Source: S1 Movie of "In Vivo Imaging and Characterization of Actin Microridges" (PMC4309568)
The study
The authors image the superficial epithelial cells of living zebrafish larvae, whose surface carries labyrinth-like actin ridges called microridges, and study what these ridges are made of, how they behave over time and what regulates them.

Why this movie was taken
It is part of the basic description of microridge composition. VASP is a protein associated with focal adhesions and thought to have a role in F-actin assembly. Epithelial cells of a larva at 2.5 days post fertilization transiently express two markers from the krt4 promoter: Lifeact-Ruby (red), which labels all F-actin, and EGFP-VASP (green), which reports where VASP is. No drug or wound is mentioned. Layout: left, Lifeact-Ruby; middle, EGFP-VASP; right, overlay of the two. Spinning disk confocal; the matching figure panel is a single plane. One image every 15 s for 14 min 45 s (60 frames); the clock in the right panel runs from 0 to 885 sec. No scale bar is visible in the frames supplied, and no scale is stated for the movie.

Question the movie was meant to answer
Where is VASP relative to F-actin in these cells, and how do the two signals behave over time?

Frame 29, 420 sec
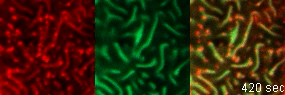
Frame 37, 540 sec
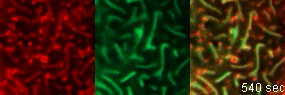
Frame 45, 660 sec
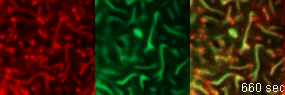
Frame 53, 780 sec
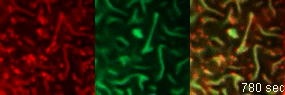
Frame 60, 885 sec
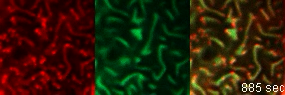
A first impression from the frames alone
The VASP-rich remnant persists for minutes as a compact body, regains Lifeact, then becomes triangular. Seen: after its tail fades the spindle tightens to an isolated oval (about 600-720 sec), among the strongest VASP signals in the field. Lifeact starts as a spot on one edge and covers more of the oval by 645-660 sec. From about 780 sec the body broadens into a triangle with Lifeact at its corner and a Lifeact-rich spot between it and the branched ridge above. Inference: it behaves neither as a ridge nor as the usual VASP-poor spots. It could be a store of assembly factors that later re-nucleates actin, or a small membrane flap. Actin appearing at the edge after VASP has collected would suit re-nucleation, but this is one body in one cell expressing tagged VASP.

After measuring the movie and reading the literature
Ridge remnant outlives its ridge and regains actin
In one living fish skin cell, a widened piece of an actin ridge lost its ridge yet stayed for the last five and a half minutes of the movie as a compact patch, the field's brightest for the actin-assembly protein VASP, and it partly regained actin signal before becoming triangular.

The decisive tests, FRAP, a membrane marker, a z-series and cells with little EGFP-VASP, cannot be run here, and no other movie of the paper carries VASP. What follows is one body in one cell.

Microridges are surface folds packed with a fast-turning F-actin network. The body begins as a swelling on one ridge, spreads to a fan, loses its tail, and stands alone as an oval from about 555 s to the end, 330 s. It is the brightest point of the VASP panel in 42 of 42 frames 19-60. Its area shrinks from 76 to about 42 pixels and regrows to about 63 as a triangle. Lifeact inside falls from 1.19 to 0.78 of ridge level, then returns to about 1.3, filling from the left edge. The gain is about 1.3-fold with small apertures; the doubling in a larger one includes neighbouring spots, and in a fixed small disc VASP rises too. Drift, focus, saturation and bleed-through do not explain it.

Several results cut against a store of factors that re-nucleates actin. The edge spot was present before VASP compacted. Its edge position is no better than chance: 0 of 51 wide patches pass that test. Timing gives no clear leader: lag zero overall, Lifeact at half-rise only two frames before VASP late on, and in the earlier phase VASP gain is followed by Lifeact loss. No ridge regrew before the movie ended.

Other results cut against calling it ordinary. It is the strongest and longest tracked of 18 wide VASP patches, though it is ridge-attached for about 30 of its 53 frames. Its Lifeact gain ranks 3rd of 18 spots in the same window, but gains with steady VASP are uncommon over the movie, 10 of 122 windows. One lower-right patch narrowed to a ridge-like strip; patch fate in general is undecided (7 of 13).

My reading, about 60%, is a widened ridge segment left behind when thin parts disassembled, with actin cycling inside it. Origin and isolation are seen; turnover as the cause is inferred from the paper's inhibitor and photoconversion data. A membrane fold is compatible; a condensate or true store is not excluded.

The paper reports VASP on ridges and Lifeact-only puncta. Figure 1F shows similar patches without comment; Figure 2 and S1 Fig show no VASP. The nearest paper opened, PMC10238495, describes moving actin clusters in microridges. New is one VASP-rich remnant whose actin signal falls and returns.

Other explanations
1. Store of assembly factors that re-nucleates actin (about 12%). For: VASP stays high for 330 s of isolation while Lifeact returns; VASP-flat gains are uncommon, 10 of 122. Against: the edge spot predates compaction; 0 of 1 ridges regrew before the movie ended; timing gives no clear order. Timing in full: field and body both peak at lag 0; at f37-60 Lifeact reaches half-rise at f49, VASP at f51, with a flat correlation (0.84-0.89 from lag -8 to +2), so no firm lead; at f19-37 VASP gain is followed about 30 s later by Lifeact LOSS (r = -0.90 at +2 frames).
2. Membrane flap or ruffle-like fold (about 18%, compatible with the best explanation). For: wide fan and triangle; Lamellipodin and Mena mark dorsal ruffle rims. Against: VASP peaks in the body's centre, not its rim. Untested.
3. VASP condensate favoured by overexpression (about 6%). For: compact oval; Lifeact edge/inner 1.03-1.23 at f30-39, apart from 1.00-1.02 at f39-40; actin shells and rings form in VASP droplets in vitro. Against: ridge origin, triangular re-expansion, even Lifeact at f44-50 (0.92-1.00). Expression level is unknown.
4. Focus, tilt or end-on ridge (about 4%). Single plane, so not fully excluded; whole-field sharpness is steady.
5. Chance meeting with a passing Lifeact-only spot: explains the edge spot alone. Lifeact edge peaks exceed the 95th percentile of shifted images in 0 of 51 wide patches, so chance is a live explanation of the spot's position but not of the later filling.
6. Bleed-through, bleaching, saturation: not supported.

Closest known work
Nearest: PMC10238495 (opened at passages): high-intensity Utr-GFP actin clusters form and move within zebrafish microridges and coincide with rearrangement. Same: compact enrichments tied to remodelling. Differs: actin only, within ridges. Left as new: one isolated VASP-rich patch that outlasts its ridge while its Lifeact falls and returns.
PMC4309568 (source, opened): VASP on ridges, Lifeact-only puncta, breaking and merging, fast actin exchange. Differs: no VASP-rich bodies described.
PMC6704121 (opened at passages): microridges are Arp2/3-dependent networks of lamellipodia-like composition formed from puncta. Differs: no VASP dynamics.
PMC4543927 (opened at passages): Lamellipodin clusters VASP and tethers it to filaments. Differs: purified proteins and leading edges.
PMC2946563 (opened at passages): Lamellipodin and Mena at dorsal ruffle rims. Differs: fibroblasts, PDGF.
PMC11009352 (opened at passages): actin shells and rings in VASP droplets in vitro and in simulation. Differs: not in ridges.
PMC4895443, PMC7535935: listing only, not opened.

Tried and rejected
- Drift, focus change, duplicates, saturation, bleed-through as causes.
- My earlier claim that wide patches share edge Lifeact spots: withdrawn; 0 of 51 beat the 95th percentile of shifted images, and the median percentile is 0.08. The shifted null mixes in sparse background, so it is only a rough test.
- My earlier claim that the Lifeact gain is ordinary: narrowed to 3rd of 18 in that window but 10 of 122 over the movie (windows overlap and can count one spot twice).
- My earlier claim that Lifeact clearly precedes VASP late on: narrowed to half-rise f49 against f51 with a flat lag curve.
- 'At least six minutes': corrected to 330 s isolated (555-885 s).
- VASP leading Lifeact gain as a general rule: lag 0.
- Patches generally becoming ridges: 7 of 13 keep ridge-level VASP, undecided. Patch linking merges neighbours, less so at the higher threshold.
- S3: wide UtrCH foci lasting 3-10 min, mostly on ridges and borders; without VASP it is not a test.
- No scale is stated for the movie, so no physical size is claimed.

